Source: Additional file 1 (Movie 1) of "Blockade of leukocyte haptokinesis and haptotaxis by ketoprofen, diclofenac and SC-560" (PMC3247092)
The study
The authors test whether three nonsteroidal anti-inflammatory drugs (ketoprofen, diclofenac and SC-560) have a direct effect on leukocyte migration, using human leukocytes in collagen gels and intravital microscopy of the ear skin (auricle) of living mice.

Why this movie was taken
It is the control for the in vivo experiments, with no ketoprofen gel on the skin. The mouse is a lysEGFP-ki animal, 10-12 weeks old, whose neutrophils express EGFP (green). Blood vessels are orange, labelled by intravenous TRITC-albumin. The chemokine IL-8 (20 µl) was injected onto the auricle to induce local inflammation. Single view, fluorescence time-lapse with image deconvolution; the logo at lower right is an overlay, not tissue. A 30 min recording is compressed to 7 s (78 frames, so roughly 23 s per frame if evenly spaced); no clock is printed, and the delay between injection and the first frame is not stated. Scale bar 20 µm.

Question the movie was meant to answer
In IL-8-injected skin without drug, where are the neutrophils relative to the blood vessels, and do their position, number, shape or movement change over the recording?

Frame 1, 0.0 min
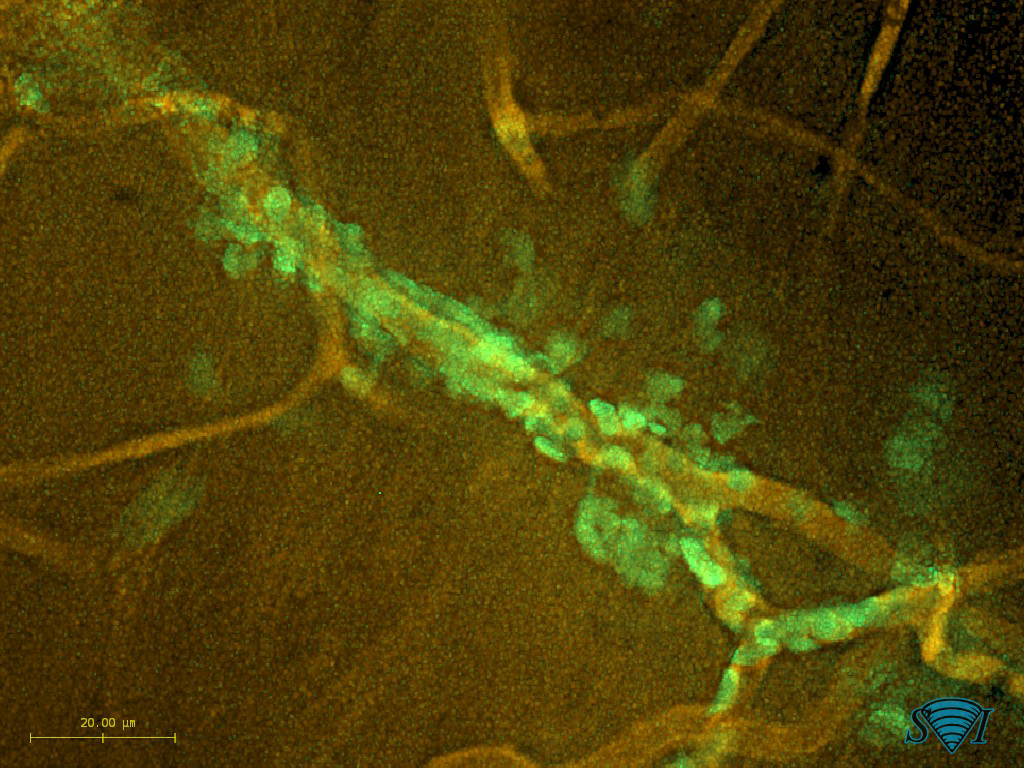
Neutrophils are already gathered at one segment of the skin's microcirculation, so recruitment was under way before the recording began. Endothelium-lined vessels carry TRITC-albumin in their plasma, and EGFP driven from the lysozyme M locus marks the neutrophils, although monocytes and macrophages can also express it, usually more weakly. Mice lack IL-8 itself, but human IL-8 can act on mouse neutrophils through CXCR2. In other tissues, neutrophils roll on selectins, arrest through activated β2 integrins, crawl along the endothelium, then cross it and the basement membrane into the tissue, mostly from postcapillary venules.

Here the cells crowd along the central vessel, probably such a venule, and line its lower branch, while most thin neighbouring vessels hold few. Many overlap the plasma label, and a single projected view cannot separate those inside the lumen from those on the outer wall. Others are clearly beyond the vessel: a cluster beside the branch and scattered cells in the surrounding dermis, suggesting that some have already emigrated. Rounded and elongated shapes coexist, but one frame cannot show who is moving.

Without ketoprofen, the recording asks whether this perivascular crowd stays put, crawls or disperses into the tissue.

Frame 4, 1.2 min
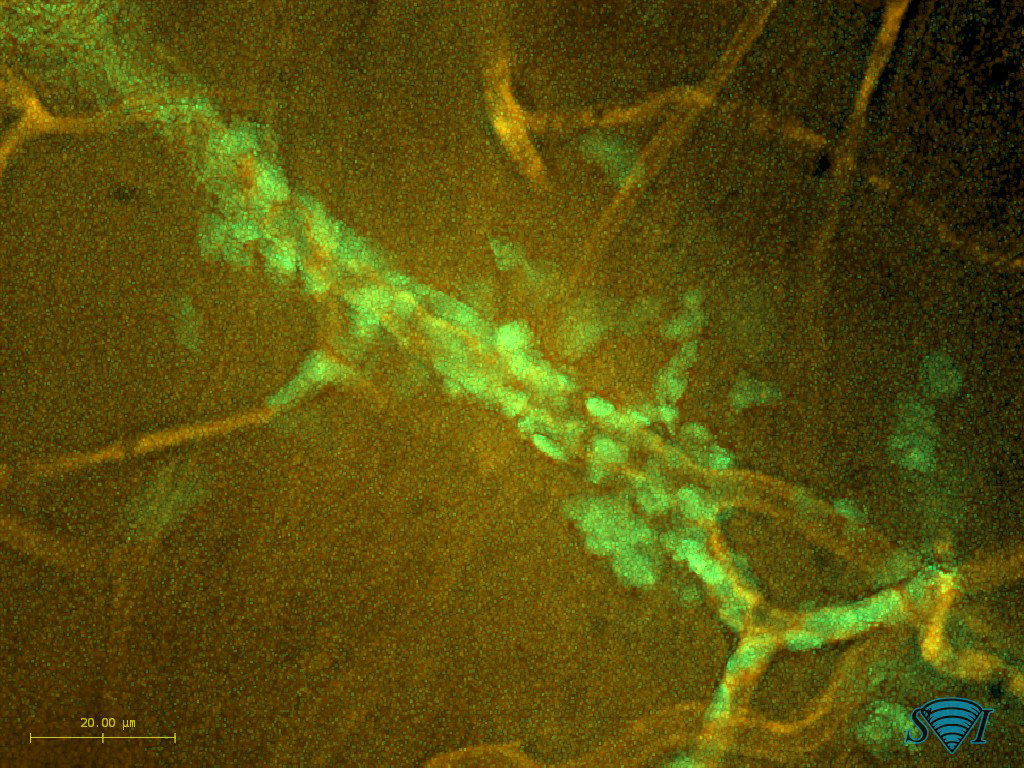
The neutrophils hold their place around the central vessel, but individual cells are already reshaping and moving within about a minute. Bright cells on its wall barely shift, consistent with firm arrest, and the cluster beside the lower branch rearranges without scattering. Beyond the wall, dermal cells change outline, some stretching into lobes, and one appears to move about 5 µm farther out, consistent with amoeboid crawling driven by actin at the leading edge.

At a side-branch junction, a rounded EGFP-positive cell gives way to a shape about 10 µm long extending into the narrow vessel. Probably it is the same cell deforming to fit the lumen, though a second could have arrived.

TRITC-albumin fades and returns in thin vessels, which could mean intermittent perfusion or focus shifts. Haze also rises around the central vessel; plasma leakage is possible, but the wider brightening prevents a firm conclusion. No crossing of the wall is resolved.

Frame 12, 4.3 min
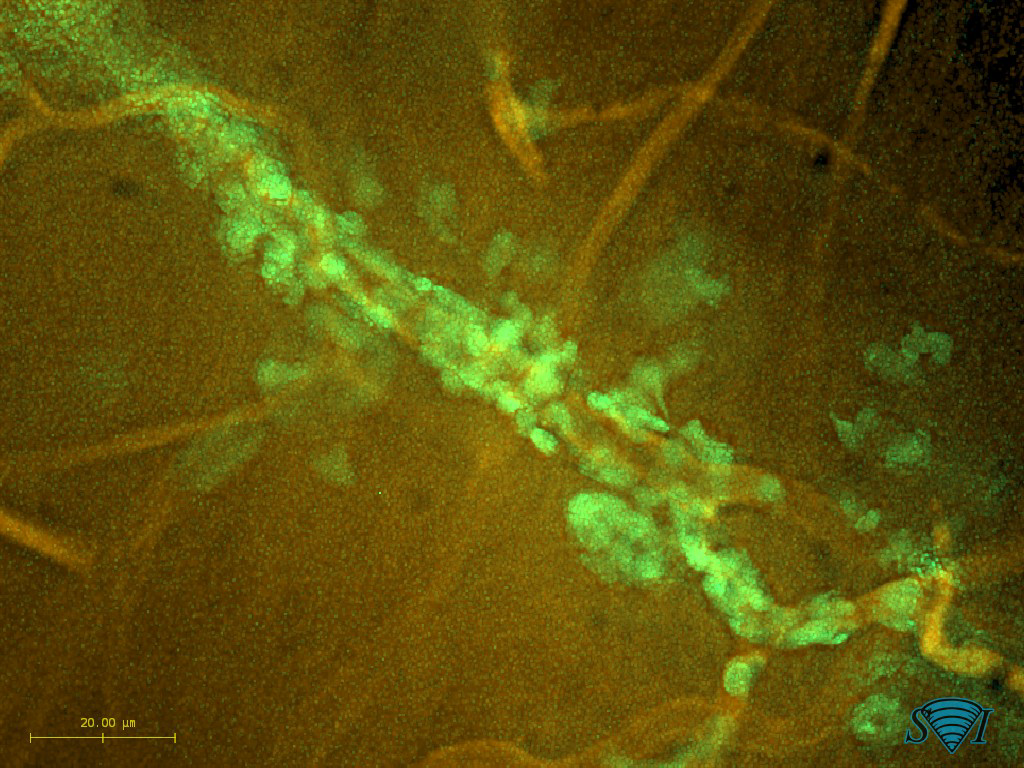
Some neutrophils are now clearly migrating through the dermis on both sides of the central vessel, while most of the crowd stays on its wall. One cell travels about 14 µm farther out in roughly three minutes, alternating between lobed and spindle shapes. At 4-5 µm/min this fits amoeboid migration, probably actin protrusion at the front and myosin contraction behind. On the opposite side, a spindle-shaped cell crawls about 11 µm outward at the same pace, and another follows the side branch outward for about 8 µm. A further cell runs roughly parallel to the central vessel until it overlaps the bend of a thin neighbouring vessel. Directions therefore differ, and a shared chemokine gradient cannot be inferred.

The stretched form seen in the side branch is gone one frame later, as that vessel dims, so it was either a cell briefly in transit or a depth effect.

Cells lining the lower branch rearrange, and a rounded neutrophil nearly fills the lower limb, lingering there; it probably impedes flow, though flow is not resolved. The cluster beside the branch alternates between lobed and compact without dispersing. New dermal cells may have entered focus; no wall crossing is resolved.

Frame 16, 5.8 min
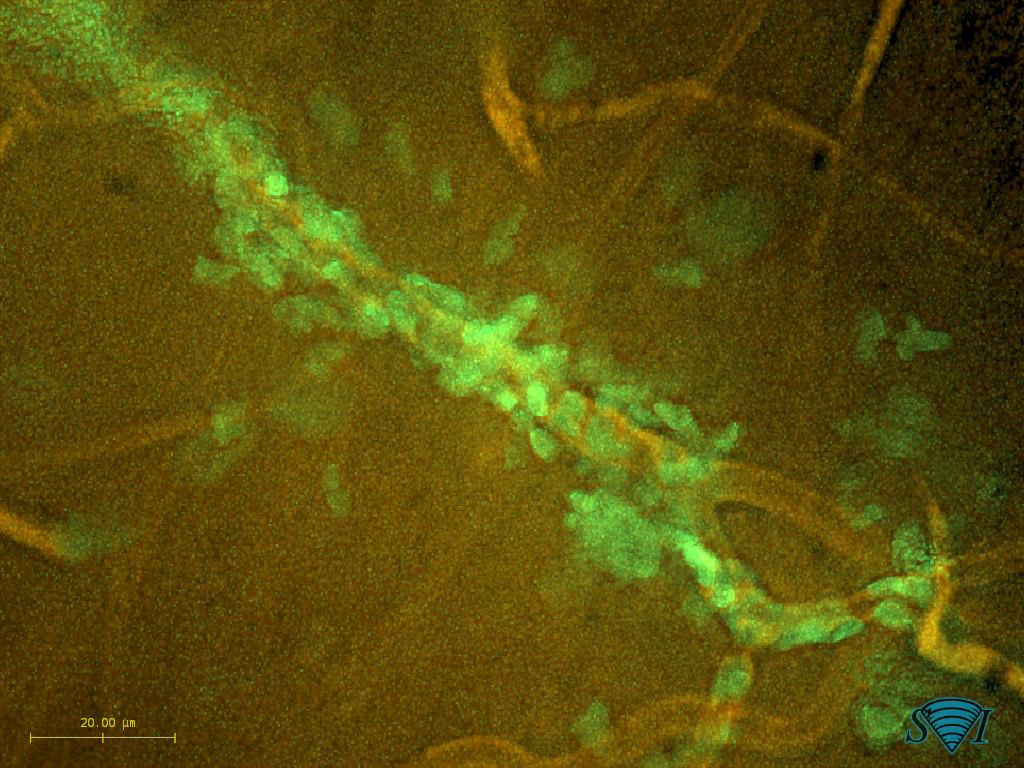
Neutrophils keep moving away from the central vessel on both of its sides, while the crowd on the wall keeps its place and is not visibly depleted. The cell already following the narrow side branch goes on outward along it, about 8 µm in 1.5 min. Another above the vessel moves out by a similar distance. A broader, fainter cell, probably out of the focal plane, covers about 20 µm and ends beside a neighbouring vessel; it can be followed through every frame, so its pace of about 14 µm/min looks real. These speeds, 5-14 µm/min, reach well above the earlier estimate and fit amoeboid crawling with rapid bursts.

The cell that had reached the thin vessel's bend passes across that vessel and moves about 6 µm beyond it on the far side, so the contact was brief and did not hold it. Outward movement predominates here, but the chemokine gradient remains unseen.

Wall cells reshape and shuffle, exposing more TRITC-albumin along the lower part of the vessel. The neutrophil in the lower limb remains, supporting lodging. The cluster persists but looks flatter, possibly from a focus change, and no complete wall crossing is resolved.

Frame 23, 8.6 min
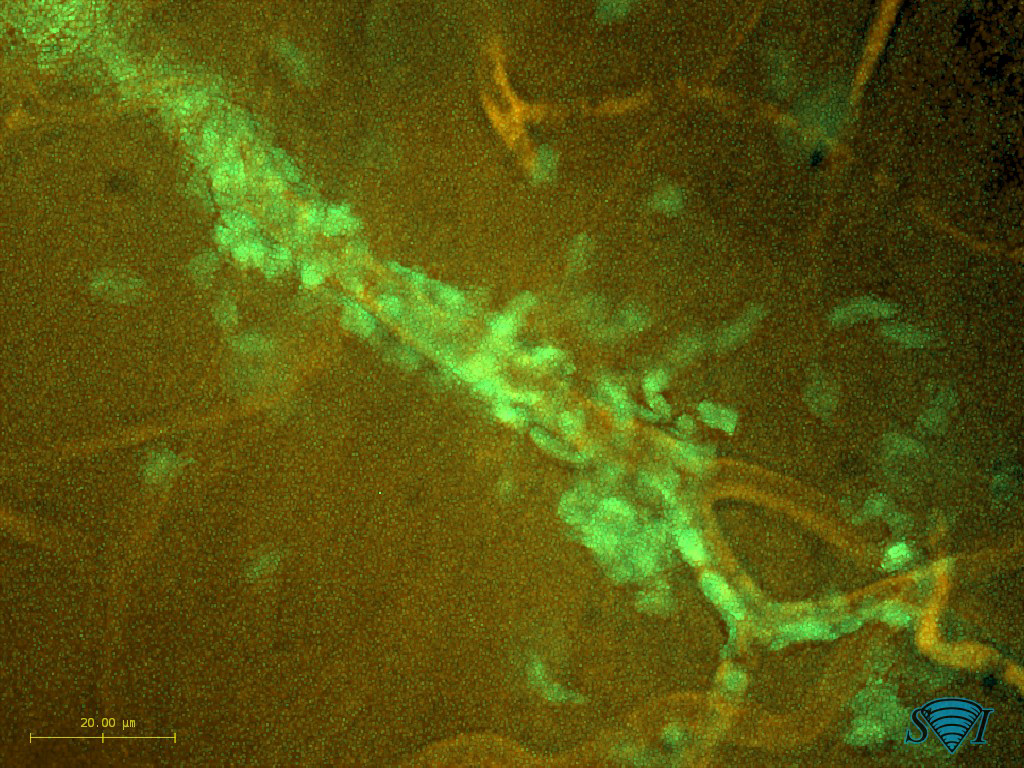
Neutrophils are now visibly leaving the crowd around the central vessel and spreading into the dermis. One that touched the vessel's flank separates and crawls about 12 µm outward, and others on both sides travel 8-14 µm, most at 3-5 µm/min. Faster runs still occur: one broad, blurred cell covers about 12 µm in under a minute on the side-branch side, and another about 19 µm in 2.7 min (7 µm/min) on the opposite side, both probably out of the focal plane. Speed thus varies widely between cells. Near the lower fork, cells that lay against the wall lift a few micrometres off it, one hooked in shape, as if their rear is still attached. They were probably already outside the endothelium, so this looks like detachment from the perivascular space; no wall crossing is resolved.

Outward travel does not mean avoiding vessels: one neutrophil reaches the end of a neighbouring vessel and pauses there. The wall crowd remains dense, perhaps replenished from blood, though no arrivals are seen. The cluster persists with more distinct cells, partly a possible focus effect, and the neutrophil in the lower limb stays lodged.

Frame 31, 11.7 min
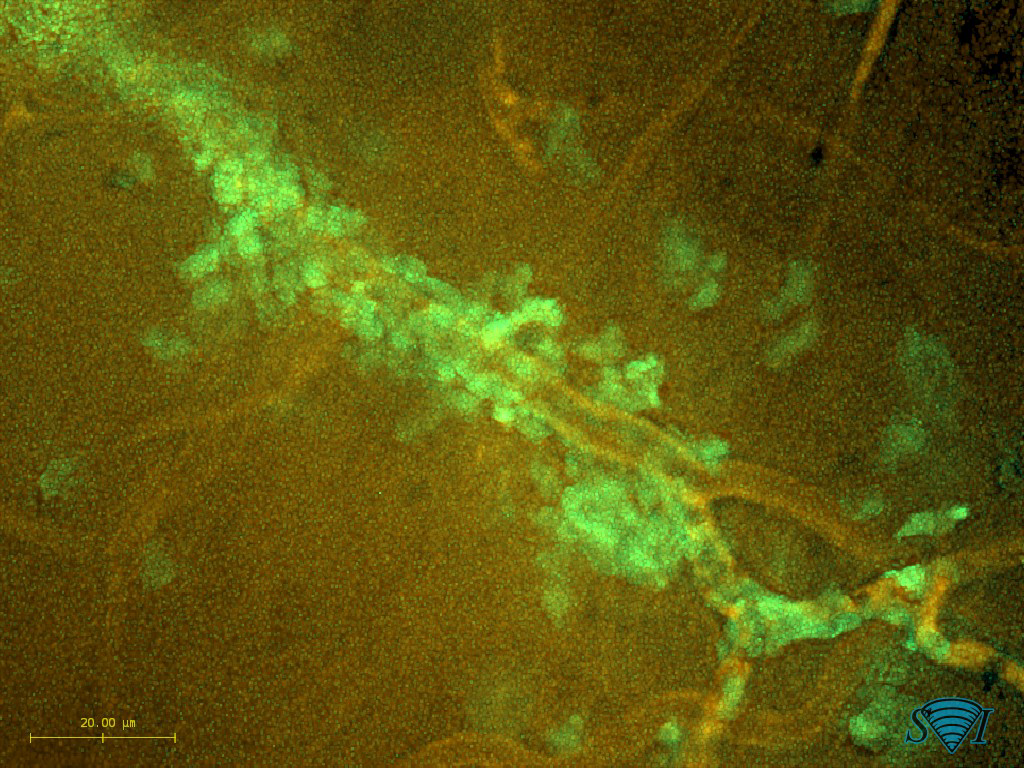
Neutrophils have thinned out along the lower third of the central vessel, while the upper two thirds stay crowded. The change builds from about 9.7 min, leaving TRITC-albumin visible as two bright margins around a dimmer core, perhaps plasma beside a column of blood cells, or two parallel vessels. The branch leading to the fork also loses its elongated cells, mostly after 10.5 min. They may have crawled or been carried along the lumen, though changing sharpness in other vessels suggests a depth shift contributes.

The neutrophil in the lower limb, round until about 10.5 min, stretches and shifts 2-3 µm, so it is deformable rather than permanently stuck. Near the far end of the fork, a rounded cell gives way to an elongated one about 6 µm away, probably polarizing to crawl.

Cells fan out from the upper flank, but the hooked cells that seemed to detach earlier have regrouped within a few micrometres of the wall, so detachment did not mean prompt departure. The cluster persists.

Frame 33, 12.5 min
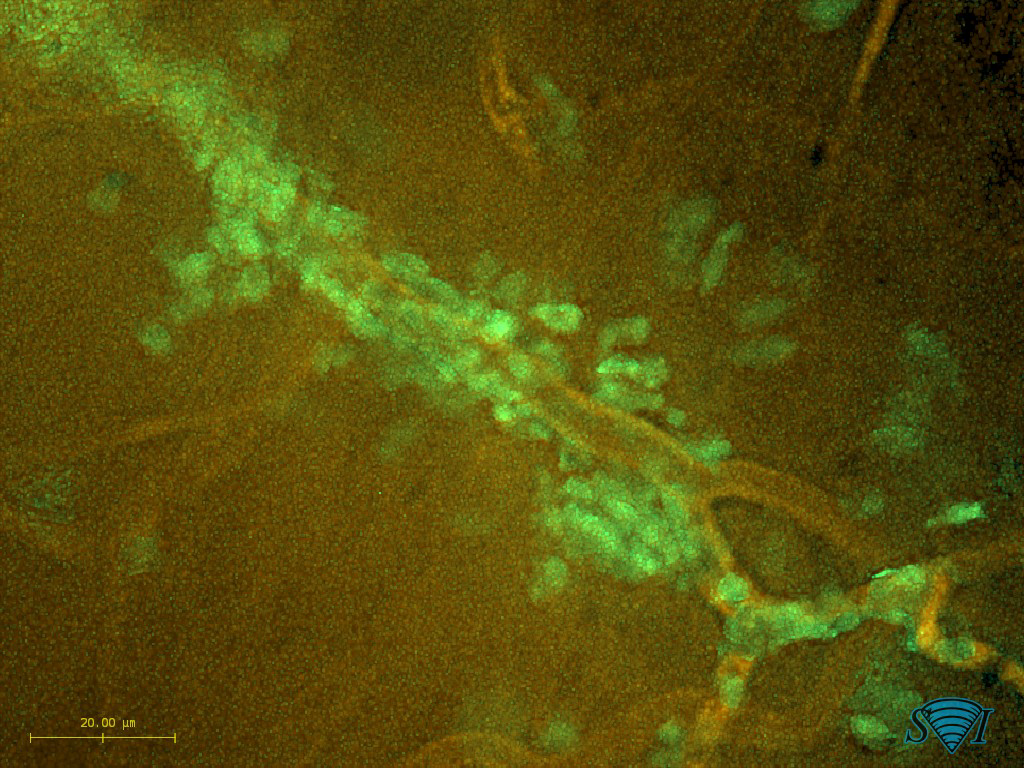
Neutrophils in the perivascular groups are separating into distinct, polarized cells while the wall crowd largely holds. On the upper flank, an arched body resolves within 50 s into a rounded cell still at the wall and an elongated one about 8 µm away. The arch may have been two touching cells, so a hooked outline is weak evidence for an attached rear. Nearby, a clump opens into several parallel, elongated cells, and the cluster beside the branch shows a similar arrangement without dispersing, though slightly sharper focus may contribute.

Dermal migration is not uniformly outward: two neutrophils beyond the upper flank reorient and crawl about 4 µm back toward the vessel, while others continue away.

At the fork, a rounded cell appears between consecutive frames, probably delivered by blood or crawling out of the adjacent cells. In the far branch, another sits about 3 µm further along, apparently within plasma. The lower-limb neutrophil rounds up again without leaving.

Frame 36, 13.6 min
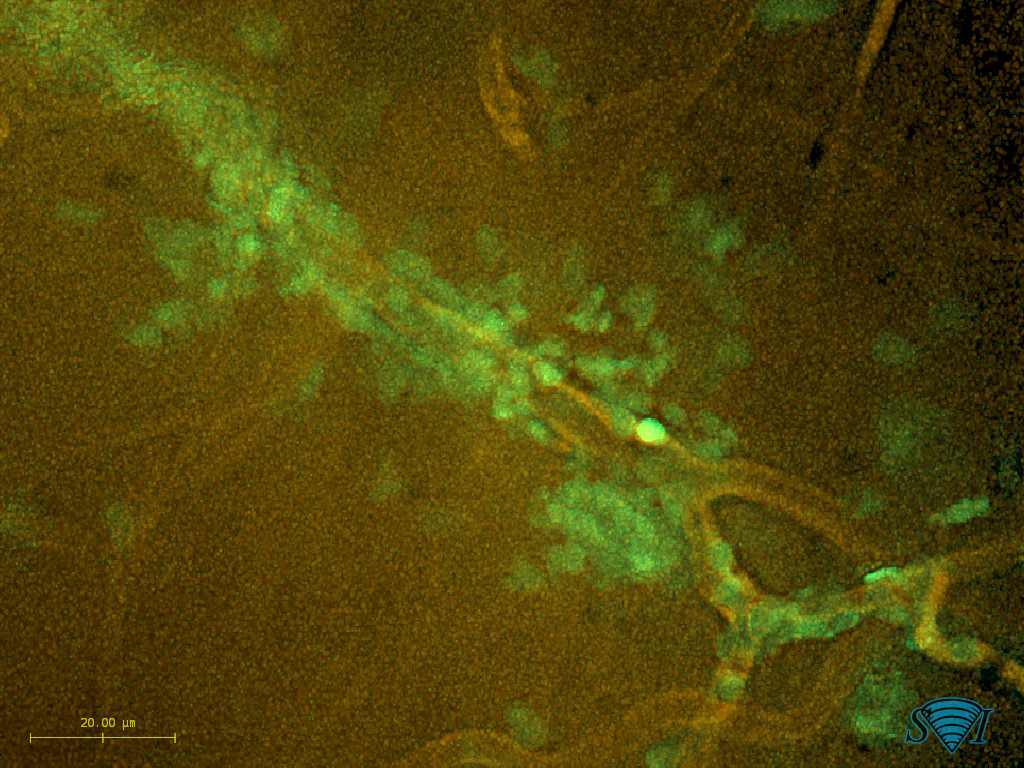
New neutrophils now appear on the stretch of the central vessel that had cleared, so this segment is still receiving cells while others leave. One bright, rounded cell appears on its upper plasma margin at 13.2 min, at the edge of the crowd, close enough to have crawled out of it, and is still within about 1 µm of that place at 13.6 min. A still brighter round cell is then seen about 16 µm further along, beside a dimmer one. As the first cell has not left, the second is a separate arrival; nothing like it lay nearby a frame earlier, so it was probably delivered by blood or rolled into place, although emergence from another depth is possible. An extra cell also appears in the limb leading to the fork. Whether the brightest cell arrests is not yet visible.

Meanwhile, two neutrophils beyond the upper flank reshape and crawl about 4 µm outward, so dermal migration continues at its usual pace. The cluster beside the branch stays put but its separate cells blur, probably a depth shift, weakening the earlier idea that they had spread apart.

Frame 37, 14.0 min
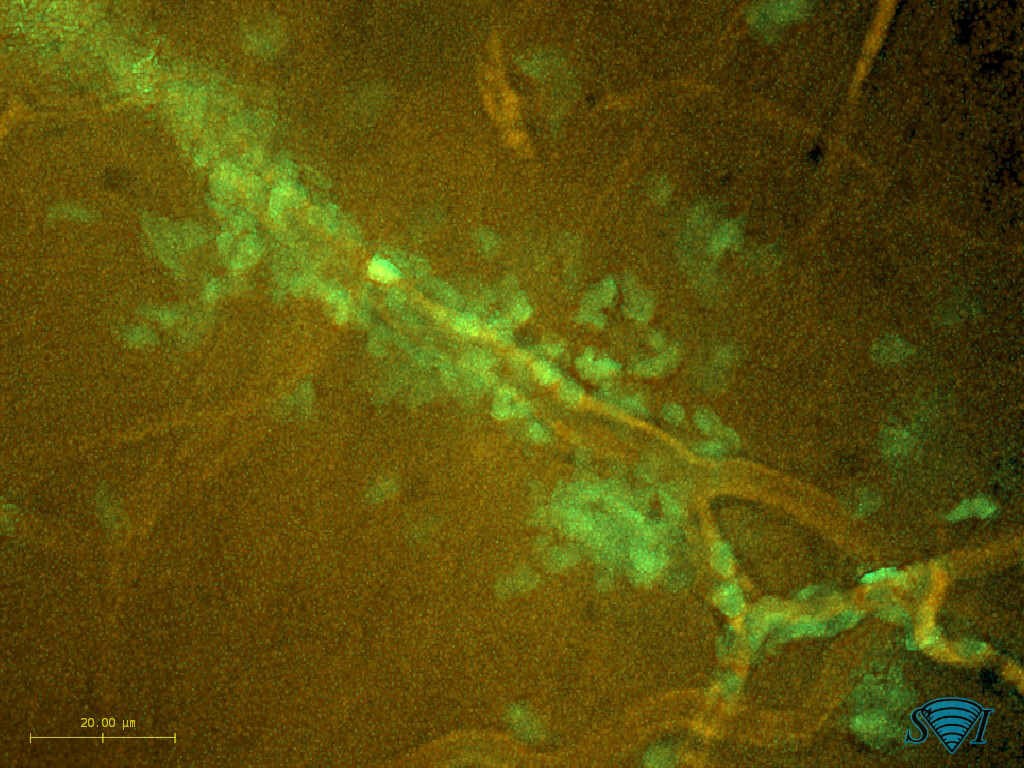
A neutrophil now appears to be rolling along the central vessel, so the brightest of the new cells did not stay where it was first seen. It leaves the cleared stretch, and a cell of similar brightness and shape sits about 43 µm away, on the same plasma margin within the crowd. If it is the same cell, it averaged about 110 µm/min (2 µm/s), far beyond crawling here. In uninflamed mouse ear venules neutrophils roll at tens of micrometres per second (PMC7700516), so the interval could hide slow selectin-mediated rolling, or a short fast roll between arrests; two different cells remain possible.

The movement away from the fork suggests flow from the narrow branches into the wider vessel, as expected for a venule. The dimmer neighbour is also gone from its place, while two cells now sit in line at the crowd's edge: one is the rounded cell that arrived at 13.2 min, which has stayed put, and the other may be the dimmer neighbour, shifted about 8 µm the same way.

Beyond the upper flank, dermal neutrophils reshape into lobed and curved forms with little net travel. The cluster and most wall cells stay put.

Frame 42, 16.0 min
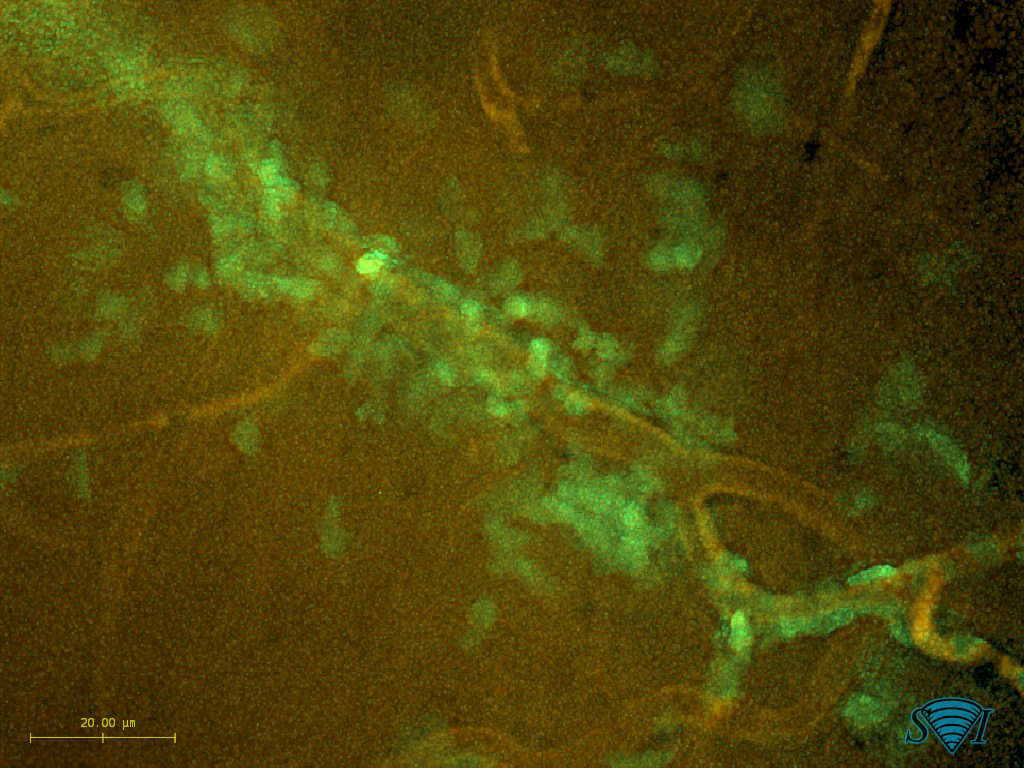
The bright neutrophil that seemed to roll has now arrested on the central vessel: after shifting about 2 µm by 14.4 min, it holds its place at the edge of the plasma. More likely than not it rolled on and stuck farther along, as when chemokine activates β2 integrins.

At the fork, a rounded neutrophil already sitting there at 14.0 min becomes intensely bright at 14.4 min, by coming into focus or because a second cell joins it. It then elongates and moves about 5 µm into the lower limb at 3 µm/min. That pace suggests crawling along the endothelium rather than carriage by flow.

Dermal neutrophils keep dispersing on both sides. One beyond the upper flank travels roughly 10 µm outward, two on the opposite side about 7-8 µm, including one from the cluster's edge, all near 4-5 µm/min. The cluster core and much of the wall crowd remain. The sharpening side vessel indicates a depth shift, so the crowd's patchier look need not mean depletion.

